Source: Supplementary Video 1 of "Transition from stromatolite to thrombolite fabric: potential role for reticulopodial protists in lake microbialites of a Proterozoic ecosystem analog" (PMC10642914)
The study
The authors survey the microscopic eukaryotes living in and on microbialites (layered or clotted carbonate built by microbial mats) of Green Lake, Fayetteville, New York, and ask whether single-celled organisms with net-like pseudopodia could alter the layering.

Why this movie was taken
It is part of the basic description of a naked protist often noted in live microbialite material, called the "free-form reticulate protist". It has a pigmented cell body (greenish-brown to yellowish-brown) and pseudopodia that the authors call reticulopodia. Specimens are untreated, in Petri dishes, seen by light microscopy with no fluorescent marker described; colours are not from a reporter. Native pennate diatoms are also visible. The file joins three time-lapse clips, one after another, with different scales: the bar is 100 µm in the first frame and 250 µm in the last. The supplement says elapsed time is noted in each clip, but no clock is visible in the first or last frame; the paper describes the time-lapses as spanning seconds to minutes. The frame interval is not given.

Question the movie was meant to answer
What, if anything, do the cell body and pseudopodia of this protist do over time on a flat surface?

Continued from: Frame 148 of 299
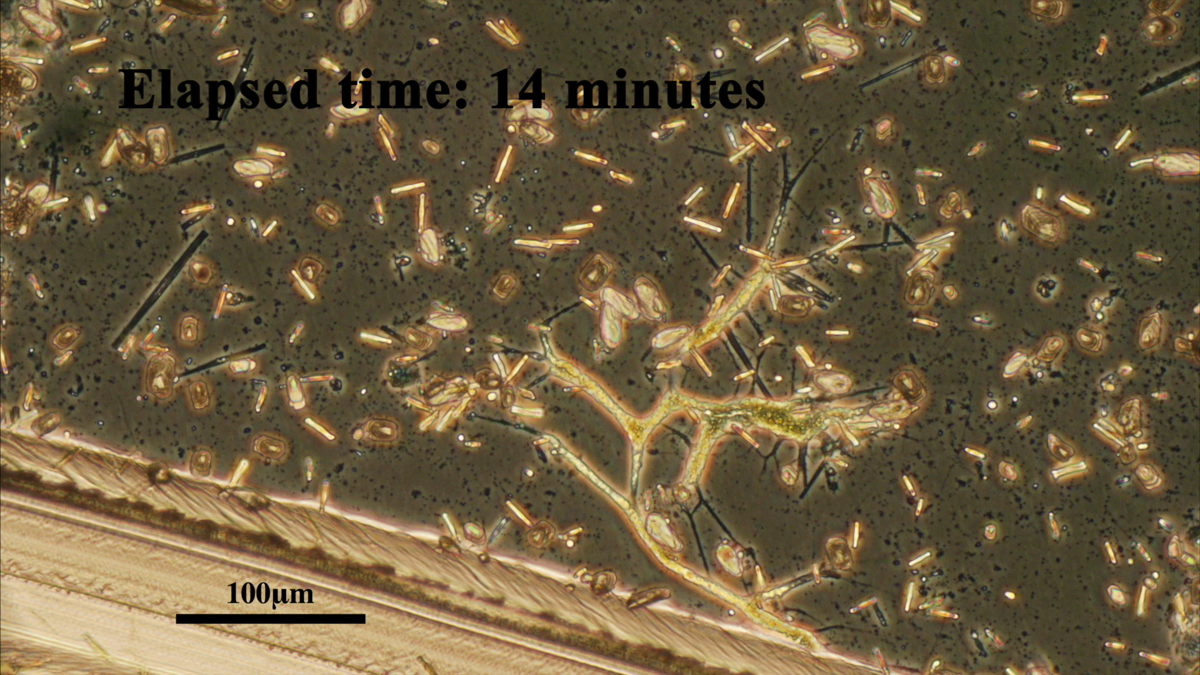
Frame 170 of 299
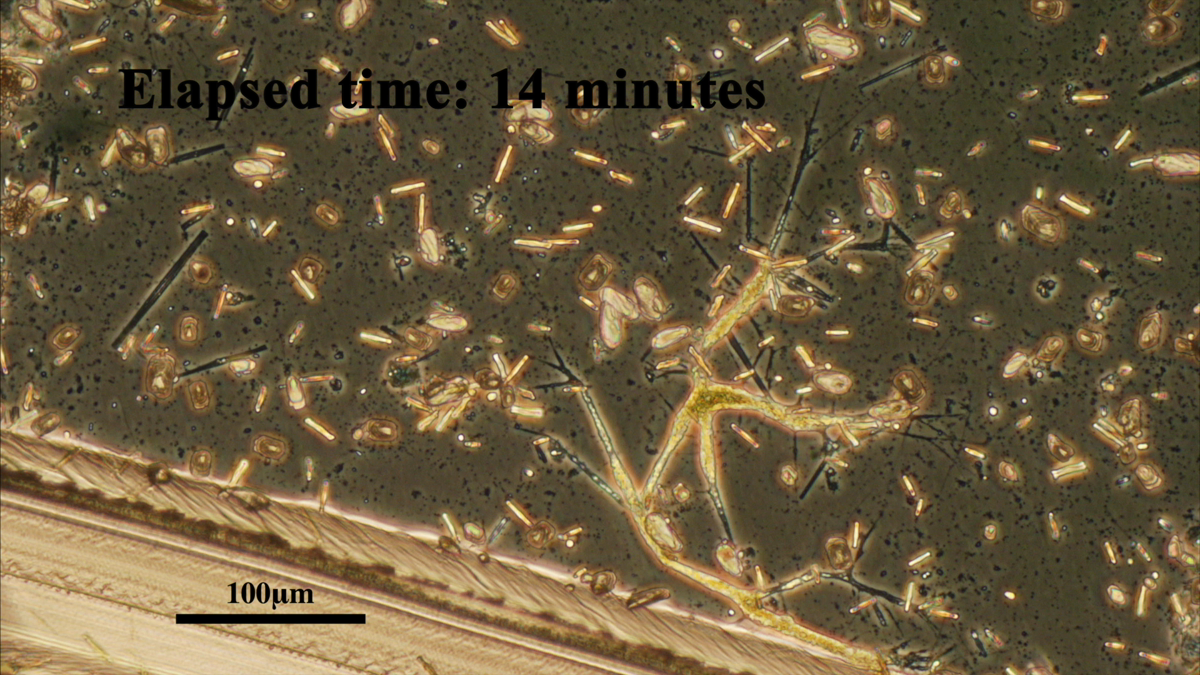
The protist is redistributing its cytoplasm toward a different front, so its leading arms are not fixed. The densest granules, earlier concentrated in the outer arm, have moved back about 40 µm to the hub, leaving that arm thinner and paler. The faint tether to the upper leading arm has refilled into a pigmented strand, confirming it was still connected. That arm's dark forked tip also reaches farther, so transport is probably bidirectional.

The rear keeps draining: both trailing trunks are now thin and pale, while the lower trunk's tip has advanced roughly 35 µm along the groove and a side branch has lengthened. The cross-strand has shortened away, bringing the upper trunk's junction down onto the lower trunk, first gradually merging and then forming a straight-sided V. Zipping could explain this: in cultured axons, adhesion closes such junctions and tension pulls them open (PMC5478281), so a draining rear that slackens would favour closure. The cross-strand could equally have contracted. Beneath the hub, the bridge's forked threads have become one taut strand. Most diatoms stay put, even where strands sweep past, with no visible ingestion.

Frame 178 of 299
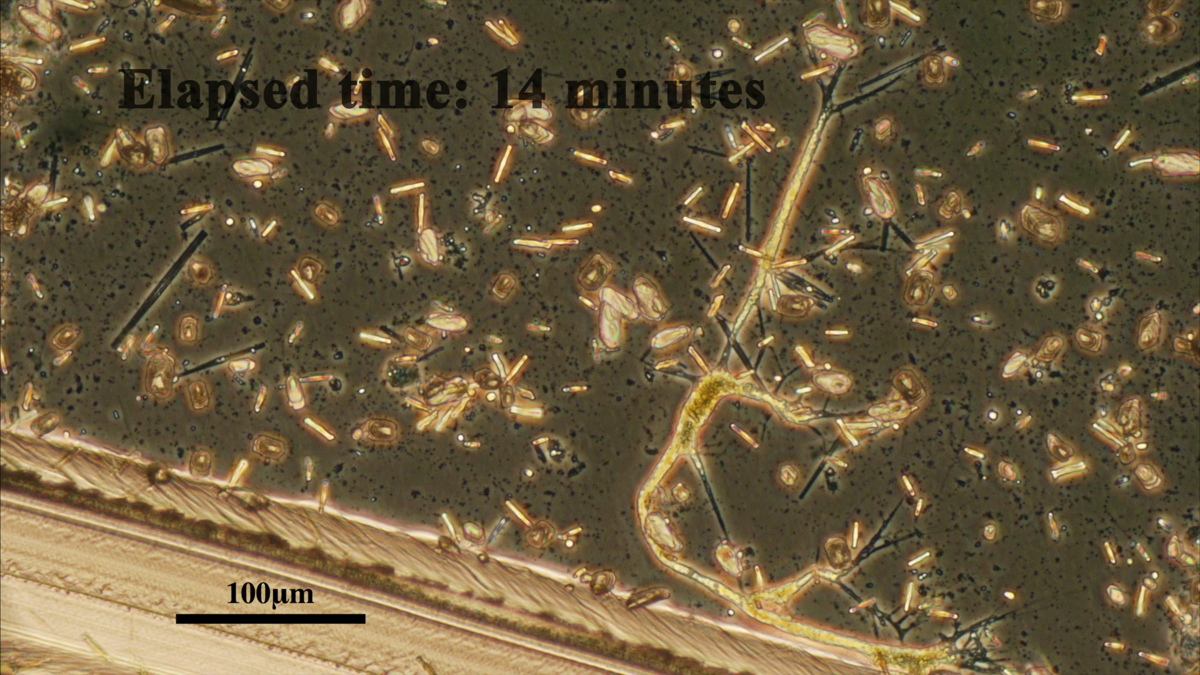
The protist has finished withdrawing its rear and is putting that cytoplasm into two fronts that point away from each other. Both trailing trunks are reeled in, first to a short stub at their V-shaped junction and then completely, and the corner relaxes into a smooth curve. Loss of this rear anchorage probably let the remaining trunk shorten and round off, while the diatom clump is left behind.

The upper leading arm fills its previously thin, dark distal strand with pigmented cytoplasm for about 85 µm, so a fine branch can serve as a track that later becomes a trunk. Its base at the hub has meanwhile thinned to slender threads. Along the groove, the pigmented tip advances roughly 35 µm, gathers dense granules and carries a spray of dark forks.

The outer arm loses its fine tips, the bridge beneath the hub drains to a thread, and hub granules shift toward the main trunk. Two competing fronts could eventually stretch or divide the cell, but it remains connected, and no ingestion is visible.

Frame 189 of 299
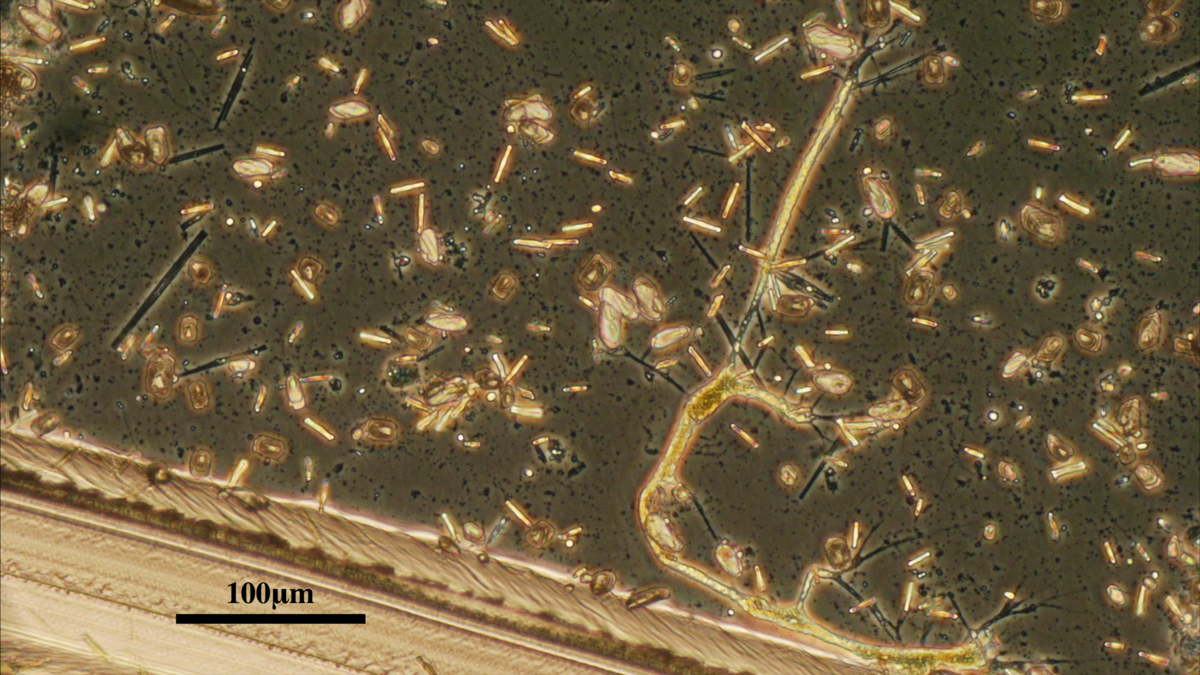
The protist keeps feeding both opposed fronts, and the link between them is narrowing. The upper leading arm's pigmented cytoplasm moves roughly 20 µm farther out and the arm bows slightly, while its base beside the hub is reduced to a longer stretch of thin, dark strands. Division there is possible, but the earlier refilling of a faint tether shows that thinning alone does not predict separation.

Toward the groove, the pigmented tip advances about 20 µm. The side branch thins, and its junction slides roughly 30 µm along the trunk toward the tip, consistent with strands zipping together or the junction being carried forward. The drained bridge no longer reaches its old attachment just below the hub; a short dark strand remains lower on the trunk, probably being absorbed.

The hub also sends a new fine branch about 45 µm toward a nearby diatom group, back on the side the cell had been leaving, so exploration is not confined to the two fronts. The diatoms stay put, without visible capture. These changes appear in one step, hiding their order.

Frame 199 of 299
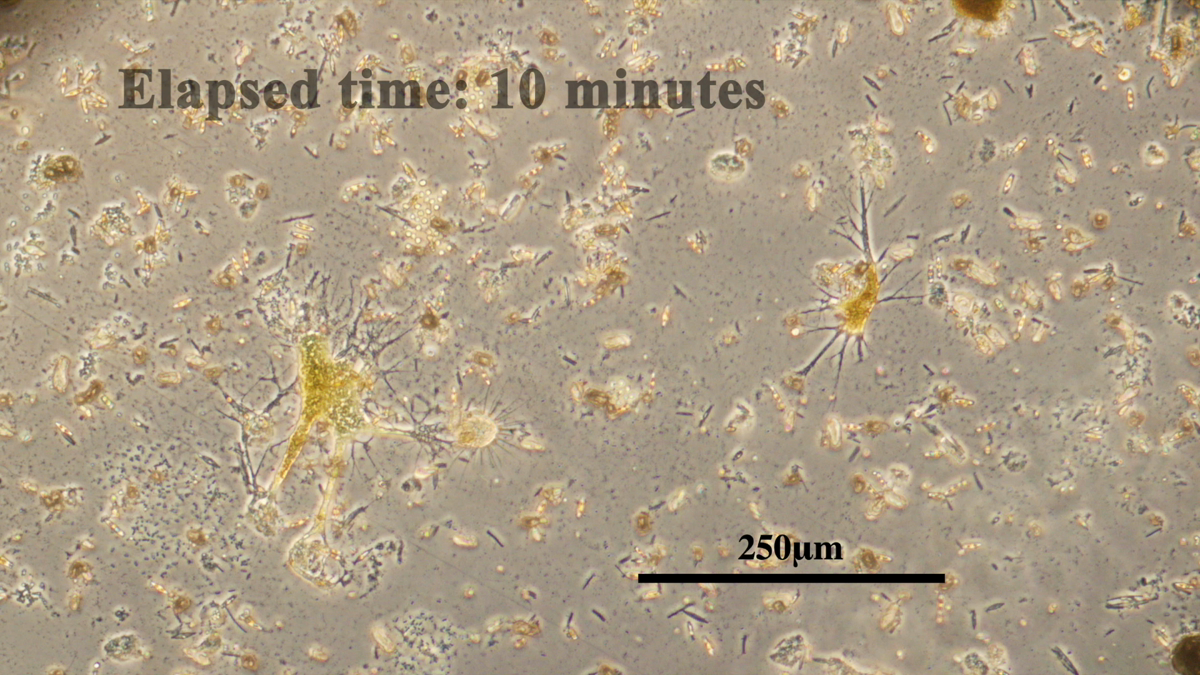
The third clip begins with other protists or another setting, so nothing here continues from the last frame, and the two opposed fronts cannot be followed to division or rejoining. Two pigmented individuals, about 440 µm apart with no visible link, keep their shapes through these opening frames. Because exposures seem to be held, this is not evidence that they are resting.

The larger cell combines the earlier forms: a compact, granular body, roughly 60 by 80 µm, sends out pigmented trunks and a dense fringe of branching dark pseudopodia. The smaller cell has mostly straight, radiating ones. The form probably depends on how much cytoplasm has moved into the arms.

Several arms end on clumps of particles, and the larger cell's longest trunk splits around one about 100 µm below the body. This could be anchorage, gathering or feeding; ingestion is not visible. A pale, spiky rounded body at the end of its side arm could be a lobe of this cell or a separate neighbour.

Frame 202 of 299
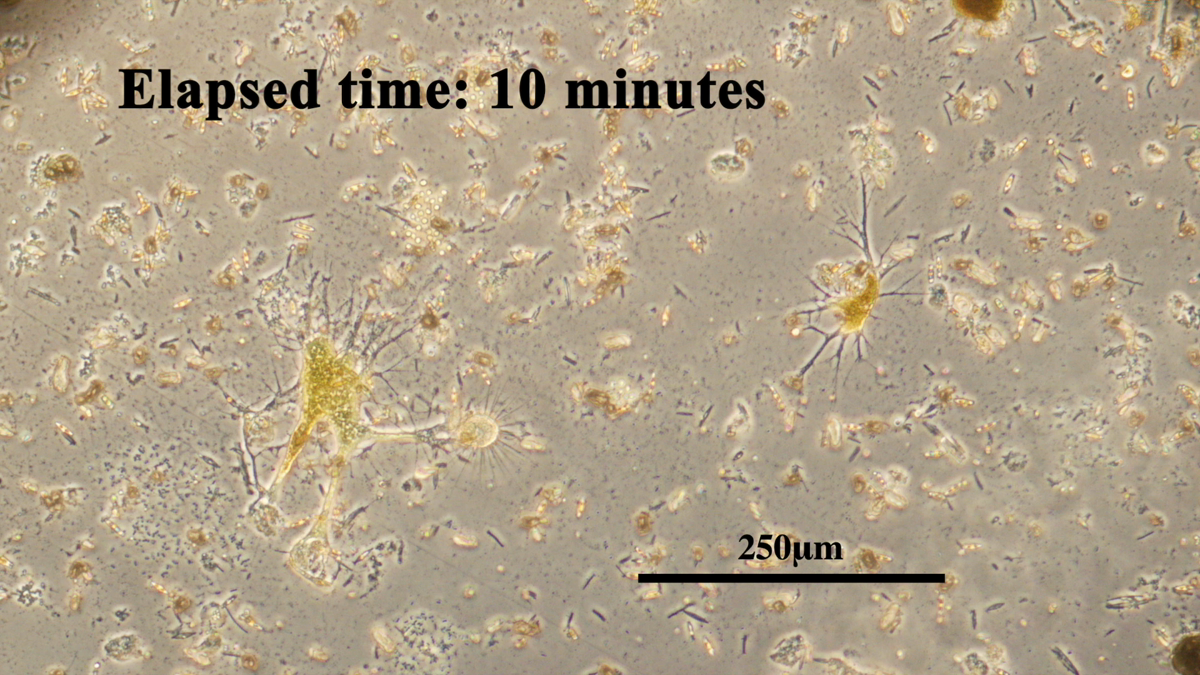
Both protists are rearranging their pseudopodia while their bodies stay anchored, so the earlier stillness was not rest. Around the larger cell's upper margin, the tangled fringe opens into longer, straighter, fan-like branches, probably through local extension, withdrawal and merging of fine strands. The body's upper end rounds slightly, but the cell does not travel. Pigment thins in the outer part of its left-hand trunk, suggesting that some cytoplasm has drawn back toward the body even as the fringe spreads.

The side arm becomes a smoother, thicker, straighter strand leading to the pale, spiky body. Cytoplasm entering it or strands zipping together could explain this; the link looks stronger, but a lobe and a touching neighbour remain possible. The smaller cell's upper trunk thins and its fine branches stand out more clearly, while its body barely moves.

These changes come in one step followed by a hold, so their speed is hidden. Surrounding particles mostly stay put, without visible capture.

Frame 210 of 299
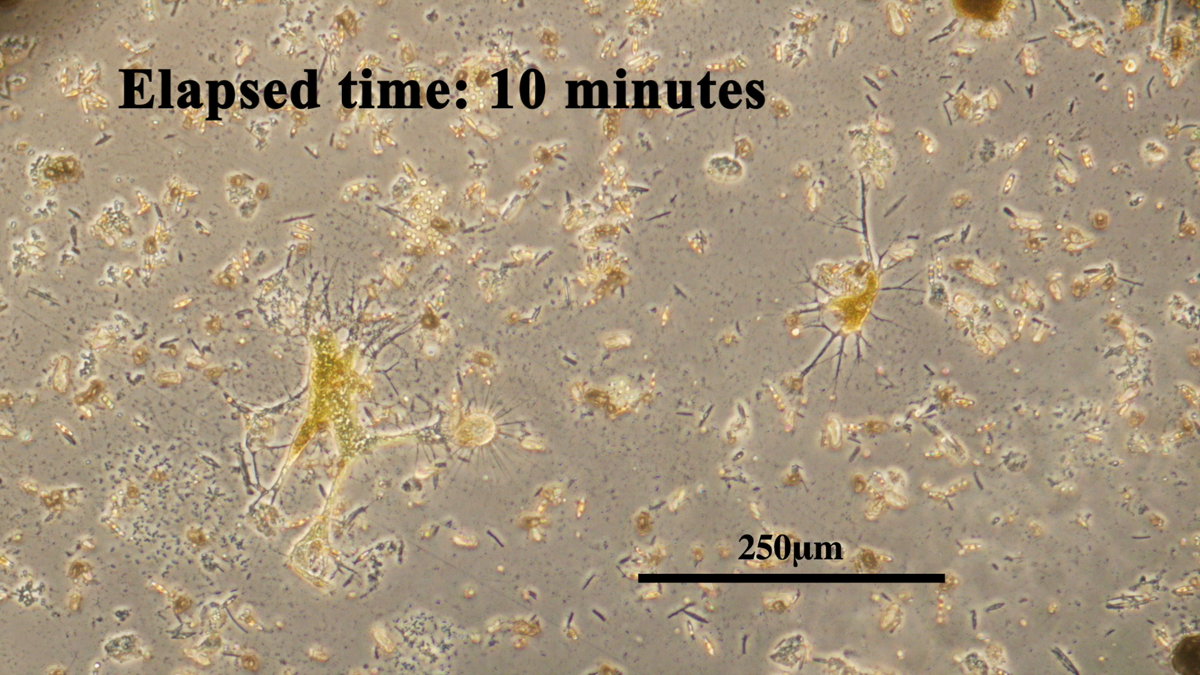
The larger protist is shifting cytoplasm toward its fringed upper margin while drawing some out of the trunks on the opposite side. The upper end of its body narrows and pushes roughly 5–8 µm into the fringe, with uneven pigmented lobes and small clear, vacuole-like spaces at the branch bases. Meanwhile the lower trunk slims and the left-hand trunk loses more pigment from its outer part, extending the drainage noted earlier. Cytoplasm has probably streamed between these regions, and the far ends remain attached to their particle clumps, so the cell is changing shape rather than leaving.

The fan-like fringe regroups into a denser spray without clearly reaching farther. The side arm, recently straight, thins and bends, so its thickening was temporary. The pale, spiky body holds its place but looks more granular, which still does not settle whether it is a lobe or a neighbour.

The smaller cell's upper trunk looks smoother toward its base, while its body barely moves. Neither cell shows clear ingestion.

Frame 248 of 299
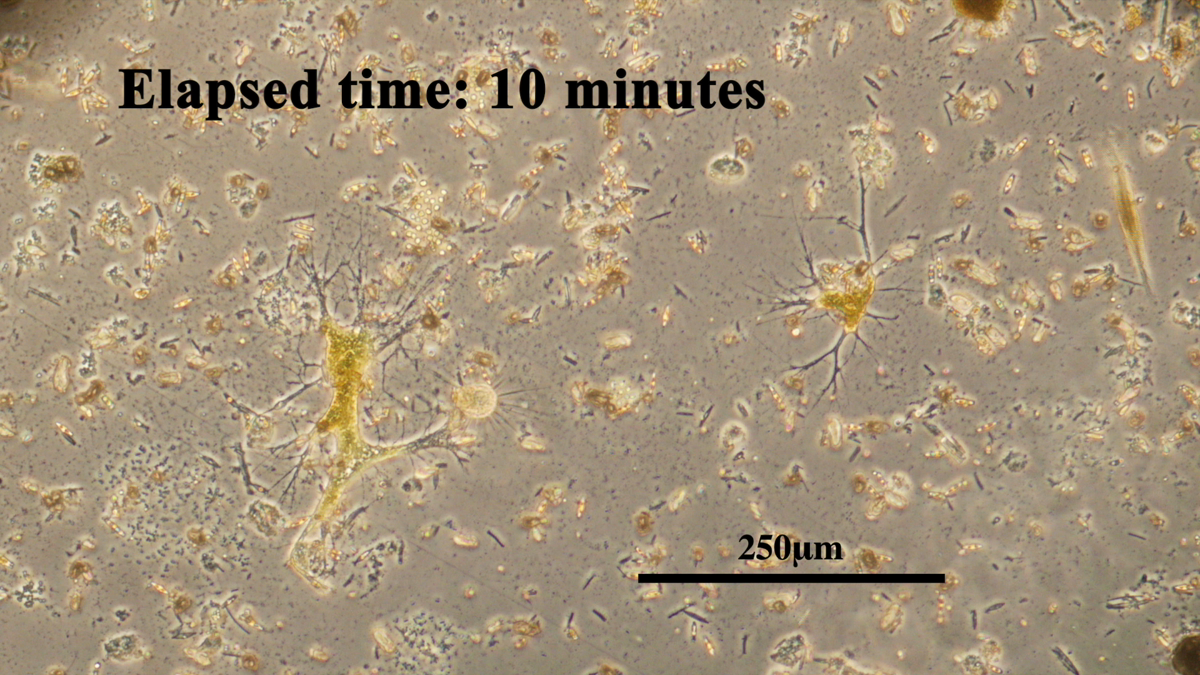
The larger protist is consolidating and shifting sideways: it withdraws its left-hand trunk and moves that cytoplasm into the body, the lower trunk and the side arm. Over three steps the left-hand trunk shortens until only fine dark branches remain, and the pigmented body, now slimmer and straighter, sits about 15 µm farther from that side. The lower trunk refills near the body but pales at its clump end. The upper fringe meanwhile reaches roughly 40 µm farther in long forked branches, so spreading and withdrawal run together.

The side arm thickens and now ends in dark forks beneath the pale, spiky body, which has shifted about 20 µm the other way. This makes a separate neighbour, perhaps heliozoan-like, likelier than a lobe.

The smaller cell gathers its lower spikes into a thicker forked branch, probably by zipping, and spreads longer ones to the left; its pigment takes a triangular shape.

A large spindle-shaped cell, perhaps a gliding diatom or a swimming ciliate, appears well beyond both networks. No ingestion is visible.

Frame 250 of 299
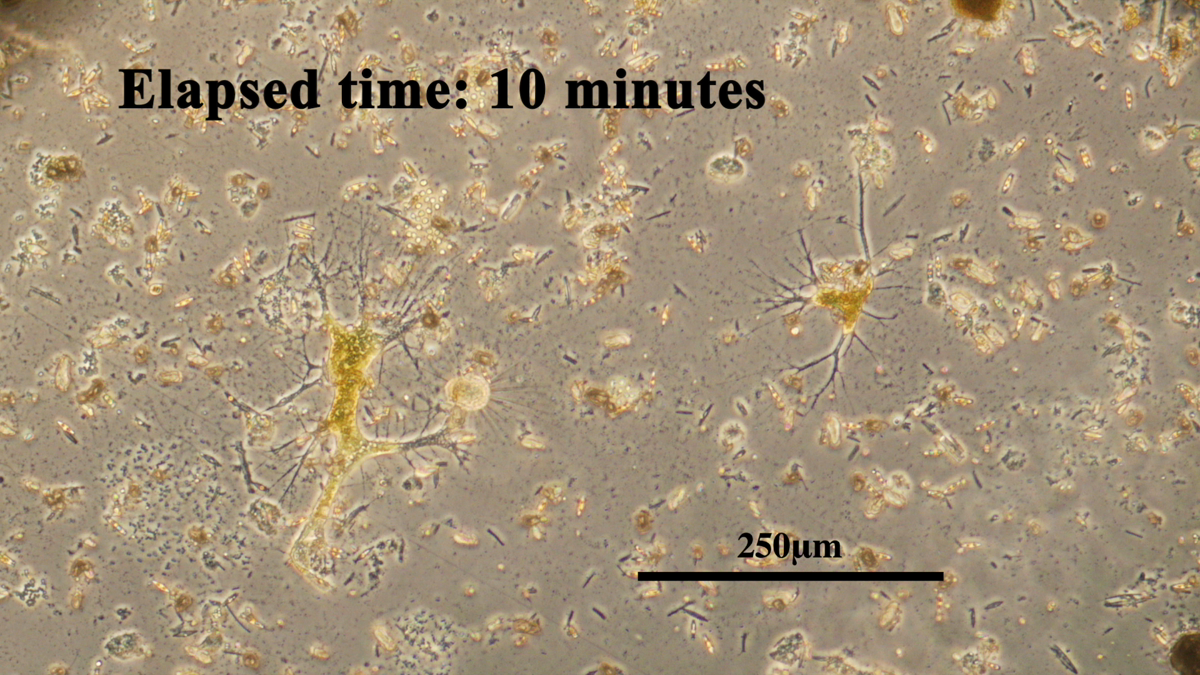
The larger protist is pulling cytoplasm back out of the arms it had just filled, which shows how quickly trunk filling reverses. The side arm and lower trunk both slim and pale, although each keeps its course and the lower trunk still reaches its clump. The body's upper end stays heavily pigmented and looks slightly broader, so some of the cytoplasm has probably returned there. The upper fringe shifts its fine branches without a clear gain in reach.

The pale, spiky neighbour moves roughly 8–10 µm back toward the body, so its earlier outward shift was not a steady departure. It could be drifting, moving itself or being tugged by contacting branches.

The smaller protist keeps its triangular body, while one thin branch on the side facing away from the larger cell reaches perhaps 10 µm farther.

The spindle-shaped cell has left within one step without disturbing nearby particles, so it moves under its own power, but that does not separate a gliding diatom from a swimming ciliate.

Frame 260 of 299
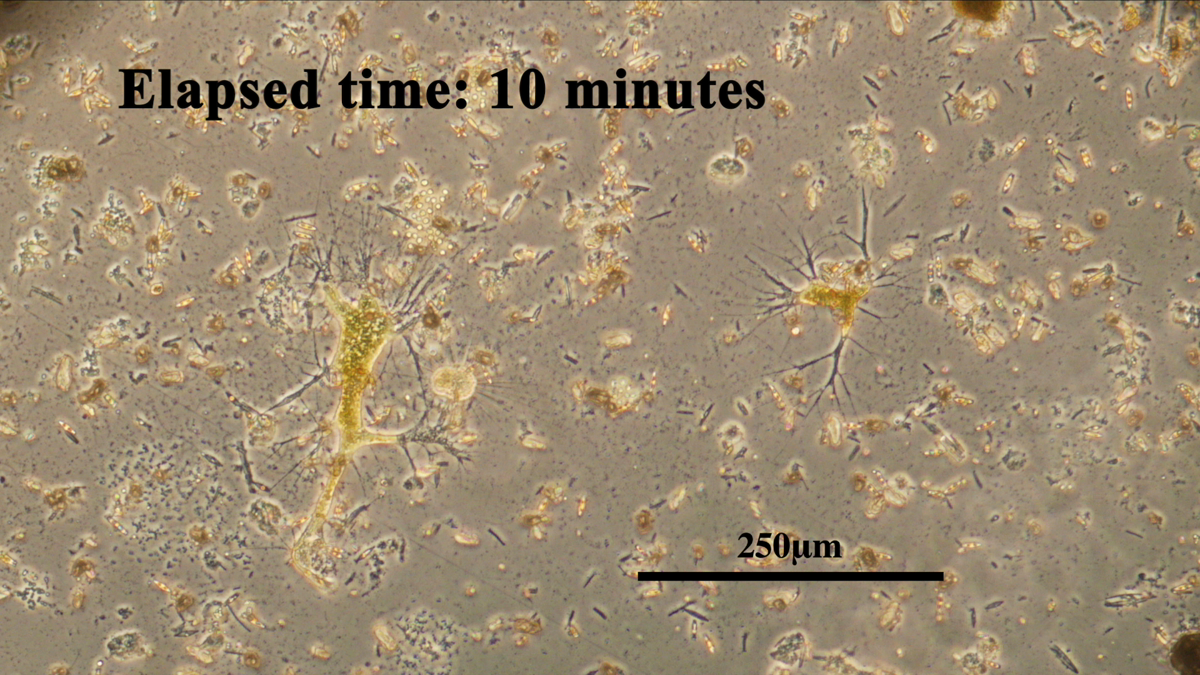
The larger protist is pushing its body cytoplasm into the upper fringe, so what it drew back from the arms is now feeding a front. Two granular lobes advance roughly 20–25 µm, one into the base of a branch that was thin and dark, while the fine tips gain no clear reach. This repeats the second clip's pattern, in which fine branches become tracks for later filling. The lower trunk slims further and the side arm's base narrows, probably supplying the shift. Both stay attached at their far ends, so the cell is stretching its mass forward without yet releasing its rear.

The pale, spiky neighbour moves another 12 µm or so toward the body and flattens from round to indented. Contacting branches could be pulling or pressing on it, but it is not engulfed.

The smaller protist spreads pigment sideways and gathers its lower branches into one longer stem that forks farther out, consistent with zipping. Its upper trunk seems to have drawn back slightly from its clump.

